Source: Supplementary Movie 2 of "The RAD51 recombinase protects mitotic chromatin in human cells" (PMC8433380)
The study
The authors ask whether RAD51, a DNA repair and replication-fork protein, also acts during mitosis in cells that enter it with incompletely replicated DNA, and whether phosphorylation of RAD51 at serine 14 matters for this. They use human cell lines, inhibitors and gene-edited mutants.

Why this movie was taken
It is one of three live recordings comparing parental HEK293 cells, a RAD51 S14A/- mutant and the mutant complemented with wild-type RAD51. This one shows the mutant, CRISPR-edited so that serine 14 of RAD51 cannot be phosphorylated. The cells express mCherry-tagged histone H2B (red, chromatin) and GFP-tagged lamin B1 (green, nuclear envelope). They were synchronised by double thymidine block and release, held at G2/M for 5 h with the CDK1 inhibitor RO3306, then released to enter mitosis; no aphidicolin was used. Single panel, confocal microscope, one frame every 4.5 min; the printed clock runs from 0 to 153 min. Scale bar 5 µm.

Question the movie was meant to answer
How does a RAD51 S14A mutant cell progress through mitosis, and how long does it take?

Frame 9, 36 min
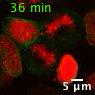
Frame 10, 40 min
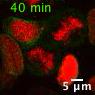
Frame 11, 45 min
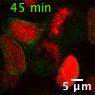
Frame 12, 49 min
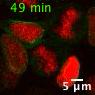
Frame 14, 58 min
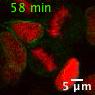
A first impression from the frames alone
Plates keep rotating and tipping for over an hour before anaphase. In the frames, the right-hand plate swings back and forth by tens of degrees and changes between bar, arc and ring. The lower plate changes between bar, arch and disc, and lies face-on for about four frames (76-90 min) before turning edge-on and separating. Adjacent interphase nuclei move much less. Metaphase spindles are known to rock, mainly through cortical dynein pulling on astral microtubules, but they usually settle. I infer that positioning forces stay unbalanced, or that a long arrest gives them time to wander. The background offers no explanation, and a link to S14A is untested.

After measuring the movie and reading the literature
Two slow-dividing cells' chromosome plates turn and tip
In a single-plane movie of two slowly dividing mutant cells, one chromosome plate swings by tens of degrees and the other mainly tips out of view before both cells divide, but one cell carrying the restored normal protein shows similar shape changes, so the cause and any link to the mutation are untested.

Three tests that the wider claim needs cannot be run here: the spindle poles are not marked, the Methods passage mentions no z-stack, and no parental cell was held in metaphase for the same time. Claims below are about two mutant cells.

The first reader saw two plates that would not settle. Measured, strong rotation holds for 1 of 2. The upper cell's plate goes from 26 to 71 degrees, back to 25, then to 68 and 111; 4 of its 8 usable steps exceed 40 degrees per 4.5 min. The lower cell has 0 of 9, median 9 degrees. It instead passes from a thin bar to a broad disc at 76-90 min and back to a bar before separating by 103 min. Interphase neighbours give median steps of 4-6 degrees, though single steps of 20 and 37 show the measurement error. Dim partial sections show that focus contributes, but it cannot turn sharp bars back and forth.

The complemented movie is the best available control. One of its two mitotic cells, undivided for about 80 min, changes between bar, V, triangle and crescent; 2 of 9 usable steps exceed 40 degrees, although its bent outline makes these less reliable. The parental plate turns 0-19 degrees per frame and divides promptly. So such shape change is not confined to S14A, but rescue is only partial.

Time in mitosis may make turning conspicuous, yet several results speak against it being sufficient: the similarly delayed lower cell hardly swings, the upper cell swings early, and the U2OS plate in Movie 7 lasts over 90 min with mild turning by eye. Whole-cell rolling and, for the upper cell, a temporary multipolar or misaligned spindle remain possible; an object at the right edge could not be assigned. The force responsible is untested.

The source paper plots the delay (Fig. 5b) but I found no mention of plate orientation in text, supplement or review. Supplementary Fig. 6d shows a tilting plate uncommented.

Plate turning is known. GAK loss makes HeLa plates turn around all axes, TYRO3 loss makes them oscillate, and controls move little (PMC6599018). Long metaphase can bring rotation, mostly after scattering, while 65% of plates held with stabilised cohesion show none (PMC3149067). Rotation is normal in frog epithelium (PMC5839792).

What is new is only the setting. I judge this real in the upper cell, probable as tipping in the lower, and ordinary in kind; a RAD51-specific effect is unlikely (about 6%).

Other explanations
(1) Focus drift or single-section sampling of a still plate. For: dim partial sections at frames 11, 13 (lower), 19, 25 (upper). Against: reversing sharp bars at frames 12-15 in the upper cell. Main cause in the upper cell about 8%, in the lower about 25%; a contributor in both.

(2) Whole rounded-cell rolling. No outline marker; not separable from spindle turning. About 25%, inside the re-orientation total.

(3) Temporary multipolar or incompletely aligned spindle. For: bracket, T, L shapes in the upper cell (frames 16-19), V/triangle in the complemented cell. Against: 2 of 2 mutant cells show two daughter masses; an extra red object at the right edge from frame 29 lies where an interphase nucleus was earlier and could not be assigned, so a third mass is not fully excluded. About 20% for the upper cell.

(4) Cohesion fatigue. Against: no scattering seen before rotation, two-way division. About 3%.

(5) Pushing by neighbours or phototoxicity: very bright neighbours change shape beside the lower cell. Untested, about 10%.

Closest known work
Nearest: PMC6599018 (passages opened). HeLa controls move minimally; TYRO3 loss gives extensive metaphase oscillation with excess cortical dynein; GAK loss gives plates 'turning around all axes in 3D'. Same visible behaviour; differs in gene, cell line, tubulin marker and 1 min frames.

PMC3149067 (passages opened): HeLa in extended metaphase rotates its spindle, mainly after chromosome scattering; of plates persisting with stabilised cohesion 35% show mild rocking and 65% none. Same: turning in long metaphase. Differs: no scattering here and both cells divide; the 65% also shows that long metaphase alone need not cause rocking.

PMC5839792 (passages opened): rotation then oscillation is normal before anaphase in Xenopus epithelium.

PMC6240335, PMC4460818 (abstracts only): PLK1 regulates spindle orientation through NuMA and NDR1; no RAD51 link.

Left as new: only the setting, one clearly swinging and one tipping RAD51 S14A HEK293 cell.

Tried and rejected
'Both plates rotate': rejected for the lower cell in the image plane (0 of 9 steps above 40 deg). Stage rotation: rejected by steadier neighbours. A third daughter in the upper cell: could not be decided. Duration as a sufficient cause: lowered after counting the lower cell and the long-lived U2OS plate of Movie 7. Repeated frames: none. Pooled statistics: not attempted with one or two cells per genotype. The U2OS movies were not measured. Search on DNA damage/RAD51 and spindle misorientation found nothing on orientation.

